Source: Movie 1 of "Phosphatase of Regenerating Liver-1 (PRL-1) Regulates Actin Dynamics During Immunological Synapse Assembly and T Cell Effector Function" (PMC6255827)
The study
The authors examine the phosphatase PRL-1 in human CD4 T cells: where it is found when a T cell meets an antigen-presenting cell and forms an immunological synapse (the organised contact between the two cells), and whether it has a role in T cell activation.

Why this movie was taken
It follows PRL-1 in live cells through an encounter. Jurkat T cells express GFP-PRL-1 (green) and CD3ζ-mCherry (red, a T cell receptor complex subunit). The Raji B cell (blue, CMAC dye) was loaded with the superantigen SEE. Time-lapse confocal microscopy at 37 °C on poly-L-lysine-coated glass. Four panels: top left GFP-PRL-1 in grey, top right CD3ζ-mCherry in grey, bottom left colour merge, bottom right transmitted light. Stated interval 5 s; the clock starts at 0 s. The printed clock may be cropped late in the movie, so total duration is uncertain. Scale bar 10 µm.

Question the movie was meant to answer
How are PRL-1 and CD3ζ distributed in the T cell over the course of its encounter with the B cell, and does either distribution change?

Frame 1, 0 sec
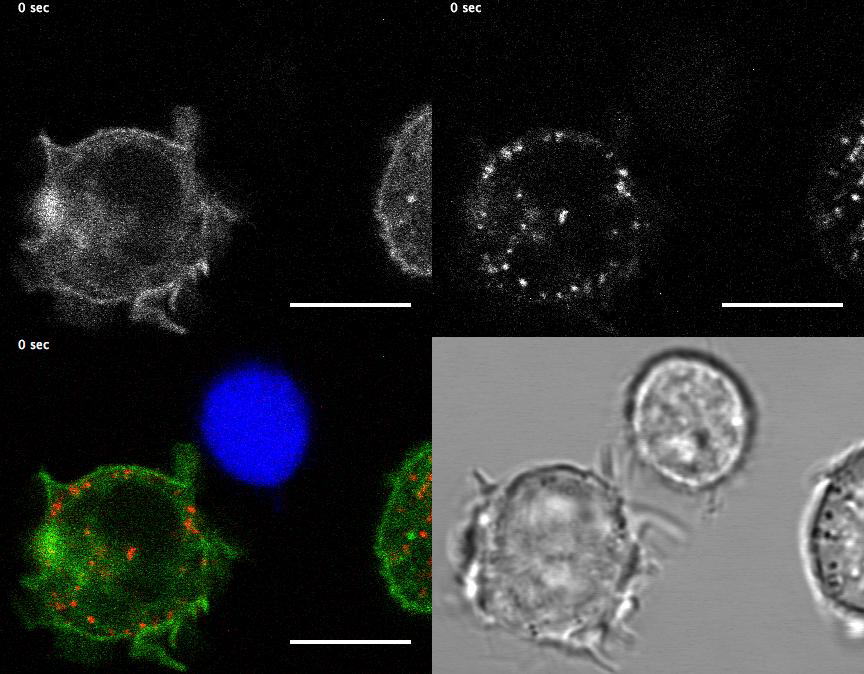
The Jurkat T cell is still searching: it extends membrane projections toward the SEE-loaded Raji B cell, but no broad, flattened contact has formed. SEE bridges MHC class II on the B cell to suitable Vβ chains of the T cell receptor, so it can trigger the receptor without a specific peptide. In other work, that signal, passed through CD3ζ phosphorylation, reorganises actin, draws the centrosome and recycling endosomes toward the contact, and gathers receptors into a synapse. PRL-1 is a small prenylated phosphatase, and its lipid tail and basic C-terminus let it bind plasma membrane and endosomes. The experiment asks whether it, too, redistributes on contact.

At this point neither protein favours the B cell. GFP-PRL-1 outlines the whole plasma membrane and fills the ruffles and finger-like projections, one of which reaches close to the B cell. Its brightest patch sits at the far edge of the cell, probably folded membrane; just inside it lies a softer internal haze, about 14 µm from the B cell, among a few deeper CD3ζ puncta and so perhaps endosomal. PRL-1 is sparse in a large round region, probably the nucleus, which lies between this haze and the B cell. Other CD3ζ puncta ring the periphery; these could be surface clusters or vesicles just beneath the membrane. A second T cell, at the field edge, shows no contact with this B cell.

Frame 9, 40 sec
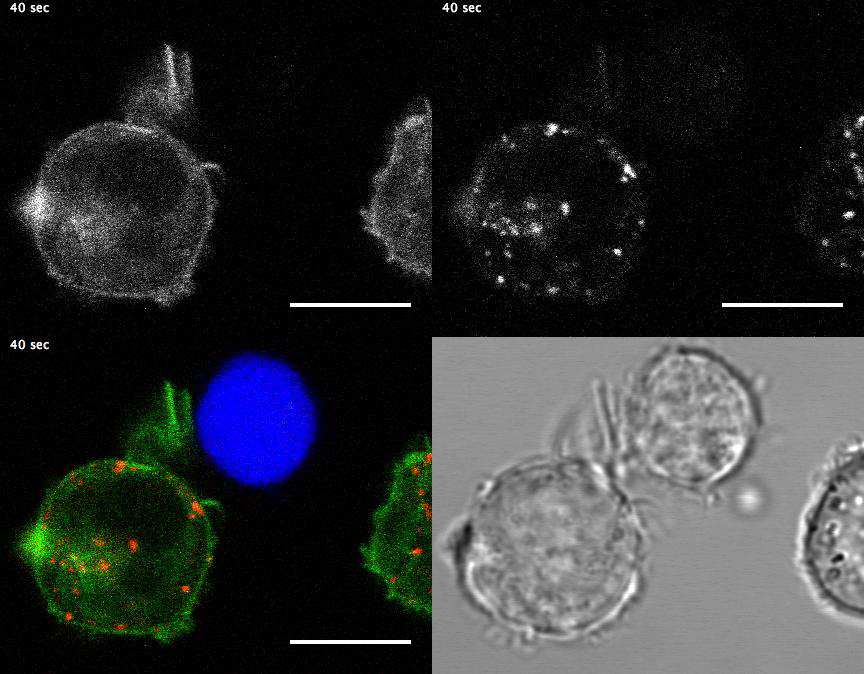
The T cell is now concentrating its protrusive activity beside the B cell. Over 40 s, the finger-like projection there widens into a sheet about 5 µm long, while the ruffles on the T cell's far side and underside mostly retract and the body rounds up. This is probably local actin-driven ruffling. The frames cannot tell whether B cell signals guide it.

GFP-PRL-1 enters the sheet as it grows, and by 35–40 s it marks sharp parallel lines, about one and a half times as bright as the free membrane. These are probably sheet edges or folds seen end-on, which stack more membrane into the same spot. Real PRL-1 recruitment is possible too: a review by one group reports that PRL-1 gathers at scanning membranes where actin polymerises (PMC6607956), and no neutral membrane marker is present here to decide. CD3ζ puncta stay out of the sheet. They remain on the cell body, including a persistent cluster on the side facing the B cell, while more appear inside on the opposite side, among the internal PRL-1 haze.

That haze has barely moved, and the nucleus still lies between it and the B cell. The brightest PRL-1 patch remains at the far pole, now a pointed protrusion with diffuse CD3ζ signal, which favours folded membrane over endosomes. No broad synapse has formed.

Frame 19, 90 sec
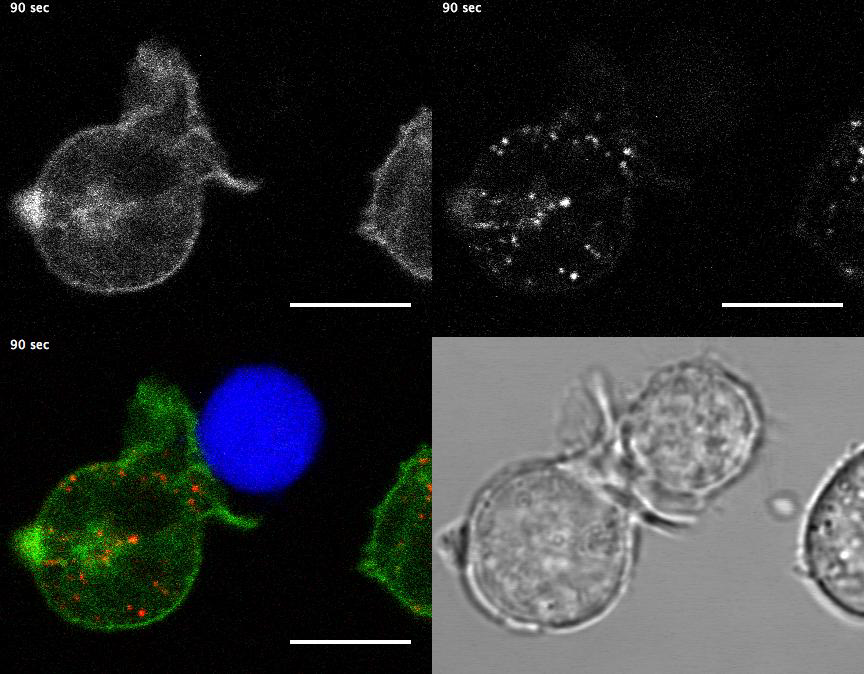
The T cell has now made contact with the B cell, by spreading membrane over it rather than flattening its whole body against it. From about 65 s, new ruffles rise from the side facing the B cell; by 80 s they bridge the gap, and by 90 s membrane follows the B cell's edge while a projection about 4–5 µm long reaches beneath it. The remaining surface becomes smoother. This is probably Arp2/3-driven actin growth, and early receptor signalling may be reinforcing it, though no signal is measured here.

GFP-PRL-1 lines the contacting membrane without clear enrichment. The earlier bright lines merge into one blade, which by 60–70 s is about twice as bright as free membrane, then gives way to a broad, dimmer sheet. This fits two membrane layers seen edge-on, but does not exclude brief PRL-1 recruitment. CD3ζ remains faint in the protrusions, with several puncta at their base.

The internal PRL-1 haze has started to leave the far side. It moves roughly 1 µm inward between 40 and 90 s with its CD3ζ puncta, so it now stands apart from the far-pole patch. It is still almost 12 µm from the B cell with the nucleus in between, and too little has changed to call this polarisation.

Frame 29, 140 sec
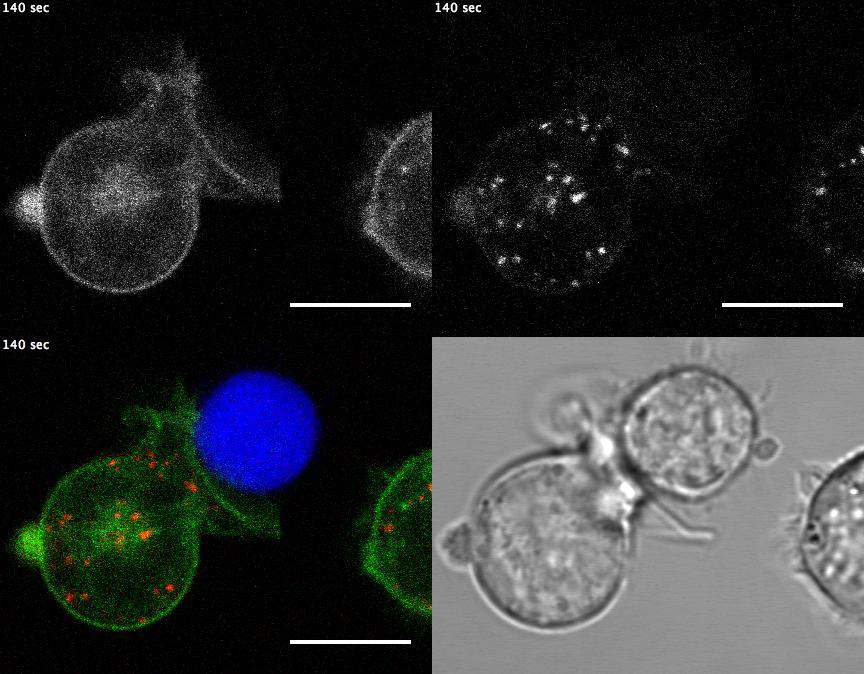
The T cell is widening its grip on the B cell, and its internal pool is starting to turn toward the contact. The lower projection lengthens to about 6–7 µm by 115 s, then stops and spreads into a sheet whose membrane curves along the B cell's underside. The upper ruffle thins and collapses into folds by 130–140 s. Actin-driven protrusion is probably being stabilised where membrane adheres to the B cell, through integrins or engaged receptors, and lost elsewhere.

GFP-PRL-1 traces this curved contact as a thin line, no brighter than free membrane elsewhere, so there is still no clear enrichment. CD3ζ puncta persist near the contact but scarcely enter the sheet.

The internal PRL-1 haze moves steadily 2–2.5 µm from the far side to the cell centre, with bright CD3ζ puncta alongside. As it does so, the dark, probably nuclear region beside the contact fills in, and a second dark region deepens on the pool's other side. The pool is therefore probably passing the nucleus while the nucleus turns or shifts away from the contact. This fits recycling endosomes carried with the centrosome, which travels past the nucleus in other T cells (PMC7817182), though a focus shift could contribute. The pool is still about 9 µm from the B cell.

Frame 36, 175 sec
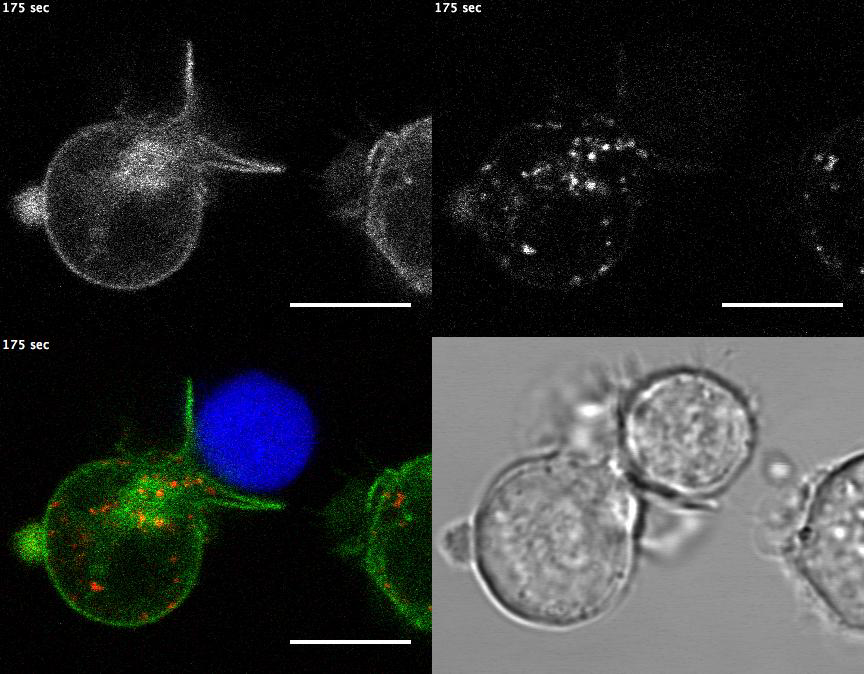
The T cell is now polarising its interior toward the B cell. The internal PRL-1 pool moves another 3–4 µm, from the cell centre to the contact side, becoming brighter and better defined, and many CD3ζ puncta travel with it: the contact-side third of the cell goes from about a quarter of the CD3ζ spot signal at 125 s to about half by 175 s. Puncta also line up just behind the contact, although others remain at the far side.

The dark, probably nuclear region completes its change of place. It is now clear on the side away from the contact, so pool and nucleus have exchanged positions along the contact axis. The far-pole protrusion stays put, which argues against rotation of the whole cell and for rearrangement inside it, though a focus shift could still add to the brightening. About 5–6 µm/min fits recycling endosomes drawn along with the centrosome by dynein, as in other T cells, but no centrosome marker is present.

Meanwhile, the upper ruffle collapses and a straight blade rises about 6 µm beside the B cell; the lower sheet becomes a thin double line beneath it. The two cell bodies now meet more closely between these flanking sheets, probably through actin-driven spreading and adhesion. PRL-1's change is therefore mainly in its internal pool, without clear enrichment at the contact membrane. Faint CD3ζ signal in the blades could be GFP bleed-through.

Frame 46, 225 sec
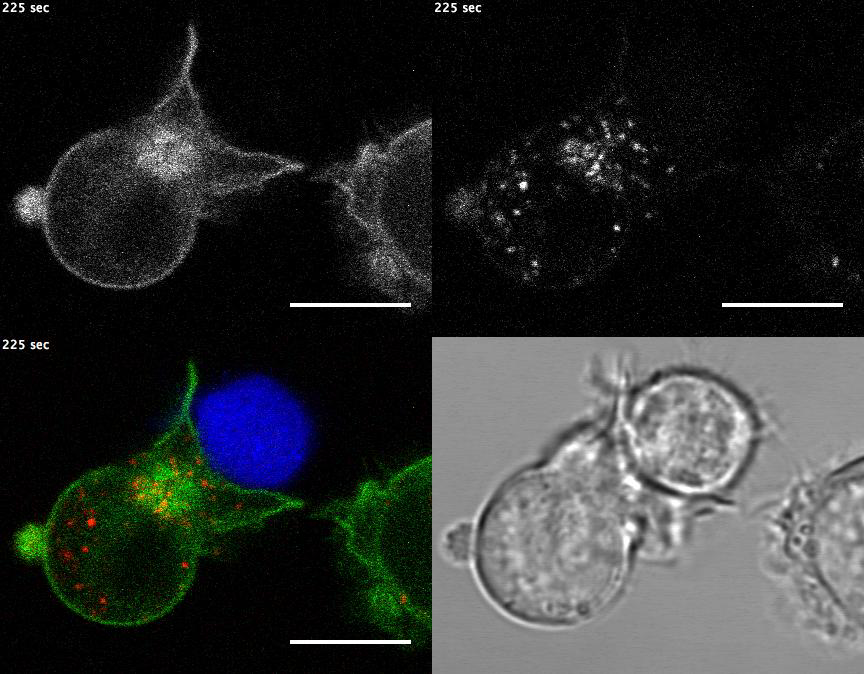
The T cell is converting its edge-on contact into a broad synapse, as its front spreads against the B cell. From about 190–200 s, the lower double line opens into a wedge of thin membrane. By 215–225 s, the base of the upper blade has filled out too, closing the notch between the cells and making the T cell pear-shaped. This fits actin-driven spreading with cytoplasm following, probably held by integrins and engaged receptors.

The internal PRL-1 pool advances only about 2 µm more, mostly by 200 s, then settles as a compact mass with its centre about 4 µm and its front edge about 2 µm behind the contact; the nucleus stays behind it. Many fine CD3ζ puncta surround it and some reach the new front, so that the contact-side third of the cell now carries more than half of the CD3ζ spot signal, while others remain near the far pole. This slowing suggests a centrosome-linked endosomal compartment nearing its docking position. PRL-1 still outlines the contact membrane without clear enrichment, and CD3ζ has not formed a central surface cluster.

The second T cell also becomes active. It pushes out a ruffling lamella, whose tip comes within about 1 µm of the first cell's wedge from about 210 s. The two T cells nearly meet beneath the B cell.

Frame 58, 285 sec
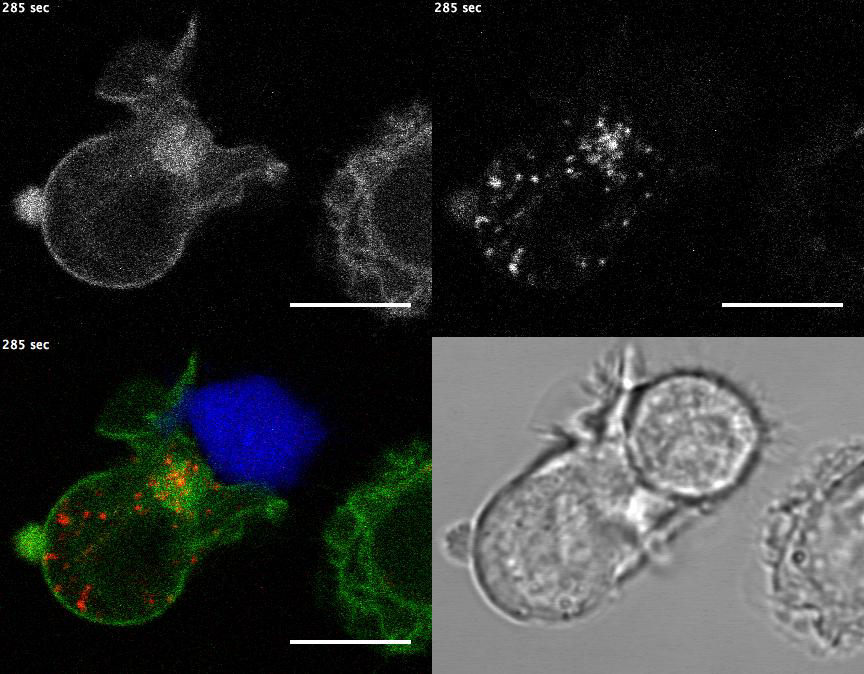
The T cell is consolidating the synapse: its internal PRL-1 and CD3ζ pools gather behind the contact while its edges keep ruffling. The PRL-1 pool creeps only about 1 µm closer and, by 275–285 s, becomes a rounder mass about 4 µm wide, with its front edge near the B cell. The nearby CD3ζ puncta tighten around and just ahead of it. This fits endosomes clustering around a centrosome near its docking site, as in other T cell synapses, though the centrosome is not labelled. Other CD3ζ puncta remain at the far side, so polarisation is incomplete.

The B cell changes too. From about 255 s its CMAC-stained body loses its round outline and a dim, stained process reaches 1–1.5 µm along the base of the T cell's upper blade. The B cell is probably extending membrane onto the T cell, although its outline in transmitted light stays round, so a focus drift toward flatter parts of both cells could contribute.

From about 245 s, a second T cell sheet grows from the blade's base, away from the B cell, and becomes a fan by 285 s. Meanwhile the lower wedge's tip shortens and folds. Actin is probably still driving protrusion, but only adherent membrane seems to last. PRL-1 marks these sheets without clear contact enrichment, and CD3ζ has formed no distinct cluster at the contact surface.

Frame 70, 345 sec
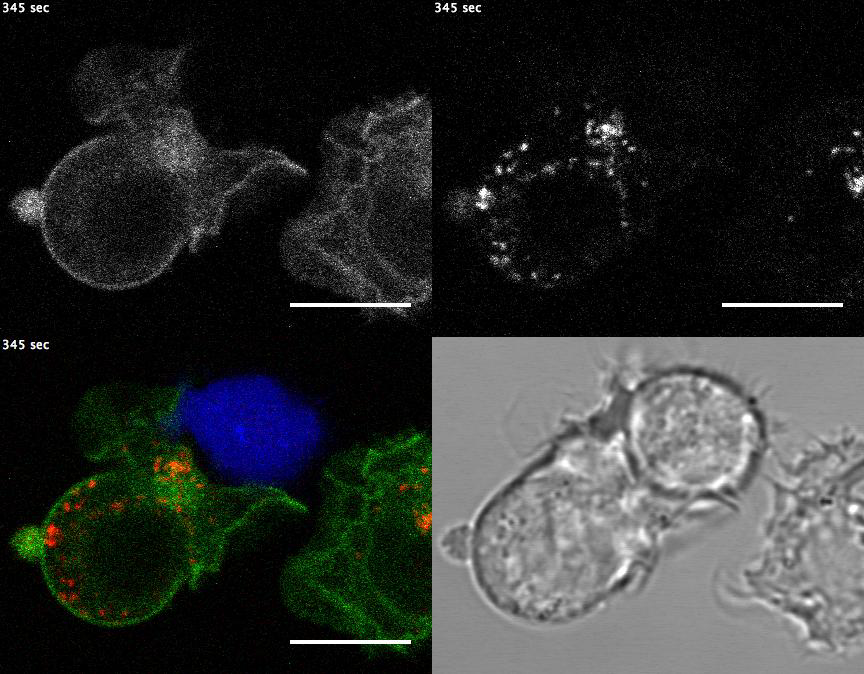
The T cell has largely finished moving its endosomal pool and is now holding it behind the synapse. The internal PRL-1 pool stays in place near the contact. It dims only in step with the GFP signal of the whole cell, as bleaching would produce, so nothing shows that PRL-1 is leaving it. CD3ζ puncta tighten into a cluster about 2–3 µm wide at the pool's front edge. This cluster is still slightly inside the contact, so probably vesicles rather than a receptor cluster on the surface.

From about 295 s, other puncta line up along the nuclear edge between far side and front, perhaps on microtubules. Yet a far-pole cluster brightens by 325–345 s, so CD3ζ is not simply flowing forward.

The B cell's stained process persists beside the blade, where transmitted light shows a dark wedge of material, supporting a real extension. Along the main contact, an unstained gap of about 1 µm opens between the T cell's front and the B cell's dye by 345 s. Transmitted light still shows the cells touching, so this is probably a lower optical plane rather than detachment.

The lower sheet smooths and extends 1–2 µm beneath the B cell, probably by actin growth on adherent membrane, while the upper blade shrinks into the widening fan. The second T cell also pushes out a broad lamella by about 4 µm toward the pair, without clear contact with the B cell.

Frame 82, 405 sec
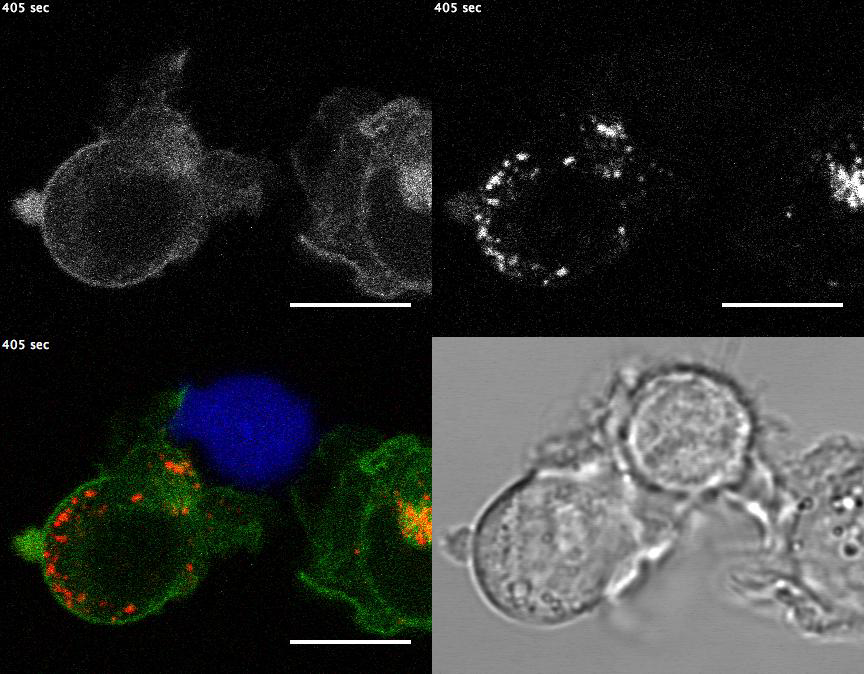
The first T cell holds its main contact while trimming the membrane around it, and a second T cell now appears to engage the same B cell. The upper fan loses its outer edge, leaving mainly a strip beside the B cell. From about 375 s, the lower sheet loses its sharp PRL-1-marked ridge and becomes a blunt lobe, its tip 2–3 µm shorter. Actin protrusion is probably giving way to retraction where adhesion is weak.

The internal PRL-1 pool stays near the synapse but dims by about 15%, somewhat more than the cell as a whole, while the CD3ζ cluster ahead of it persists. CD3ζ puncta also brighten into a crescent beneath the far membrane, and the balance tips: the far third of the cell now carries slightly more CD3ζ spot signal than the contact side. This could reflect vesicle redistribution or a focal shift. The gap of a little over 1 µm between this T cell's front and the B cell's dye, beside the B cell's stained process, also points to focus, because transmitted light shows the contact intact.

From about 375 s, transmitted light shows the second T cell's processes reaching the B cell. An internal PRL-1 pool packed with CD3ζ comes into view there, consistent with a shared endosomal compartment; whether it is polarising or simply entering view with the cell is unclear.

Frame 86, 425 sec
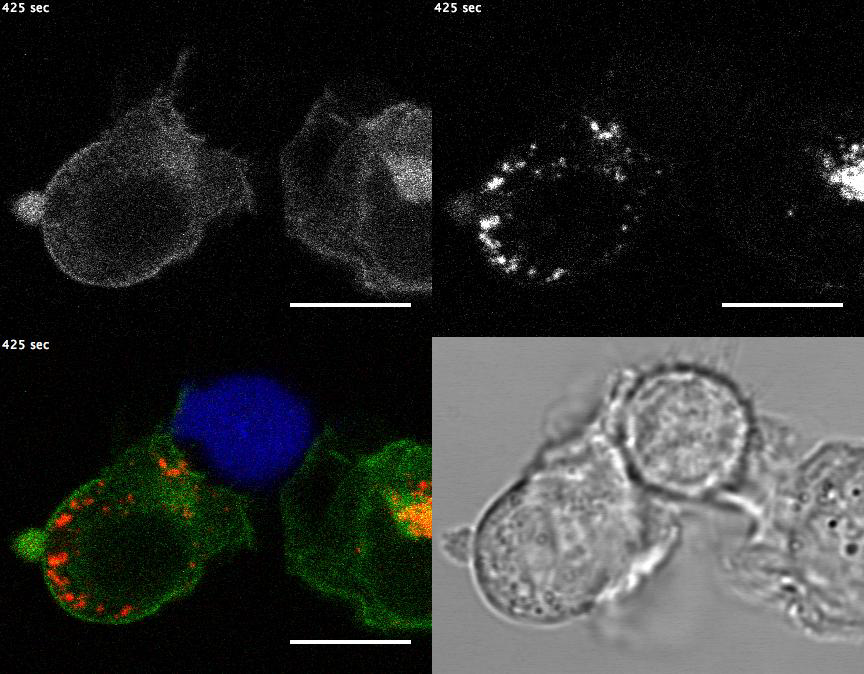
The first T cell keeps its synapse while clearing away loose membrane, as the second T cell widens its hold on the same B cell. The first cell's upper fan collapses to a thin PRL-1-marked strand beside the B cell, and its shoulder slopes more smoothly into the contact. Its lower lobe shortens by another 1 µm or so. Actin-driven protrusion is probably losing to retraction away from adherent membrane.

This cell's internal PRL-1 pool stays behind the contact as a diffuse haze, with no new enrichment at the membrane. The CD3ζ cluster ahead of it loosens slightly, while the far-side crescent gathers into fewer, larger clumps, perhaps by vesicle clustering. The far third of the cell now carries more than half of the CD3ζ spot signal and the contact side about 30%, so in this plane CD3ζ favours the far pole even though PRL-1's pool has not gone back there. A lower optical plane could exaggerate this.

The second T cell's front advances about 1 µm and loses its ridges, and transmitted light shows its membrane spreading up the B cell's flank. Its CD3ζ-rich PRL-1 pool looks more compact and up to 1 µm nearer, but this is too small to separate polarisation from whole-cell movement.

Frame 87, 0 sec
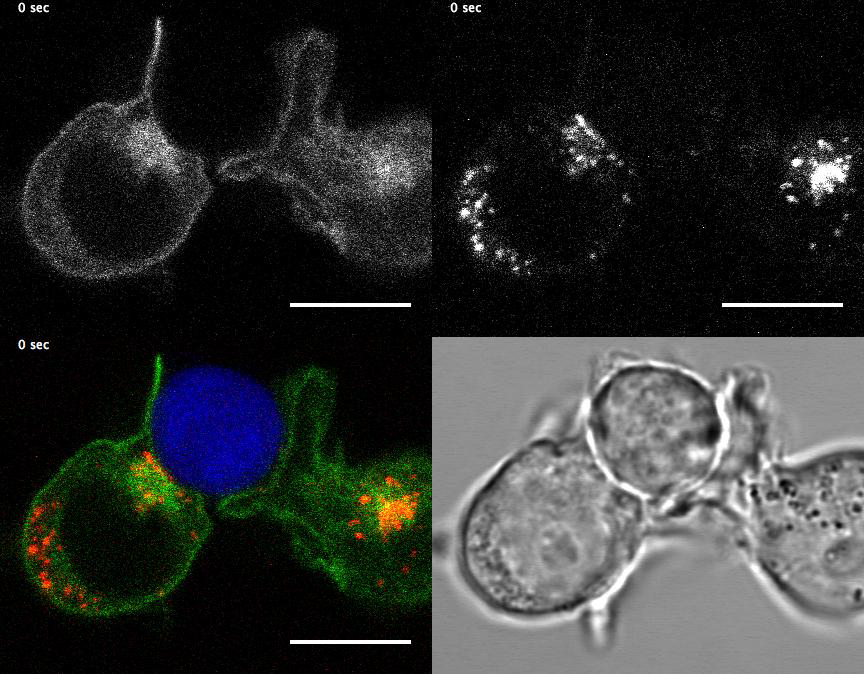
The first T cell now appears to have a more mature synapse, with its endosomal pool docked against the B cell. The clock restarts here and the cells change abruptly. This is probably the same trio after an unrecorded gap, so no speeds can be read. The B cell's dye is also about 20% brighter and its outline round again, so the optical plane or settings have probably changed too.

The internal PRL-1 pool, a diffuse haze before, is compact again, about 4 µm wide, and pressed against the contact with its centre only 2 µm from the B cell and CD3ζ puncta throughout and along its front. This fits a recycling compartment held by a docked centrosome, though the new plane may sharpen it. Where the pool abuts the contact, it lies too close to the membrane to tell whether PRL-1 also accumulates at the surface; along the rest of the contact, PRL-1 is about as bright as on free membrane. The far-side CD3ζ crescent persists, so CD3ζ remains split between both poles.

This cell has lost its lower lobe and rounded up, keeping a thin strand beside the B cell; its far-pole protrusion now falls at the field edge. The second T cell now wraps the opposite flank and sends a finger beneath the B cell, yet its mixed PRL-1–CD3ζ pool stays about 7 µm back: spreading without docking.

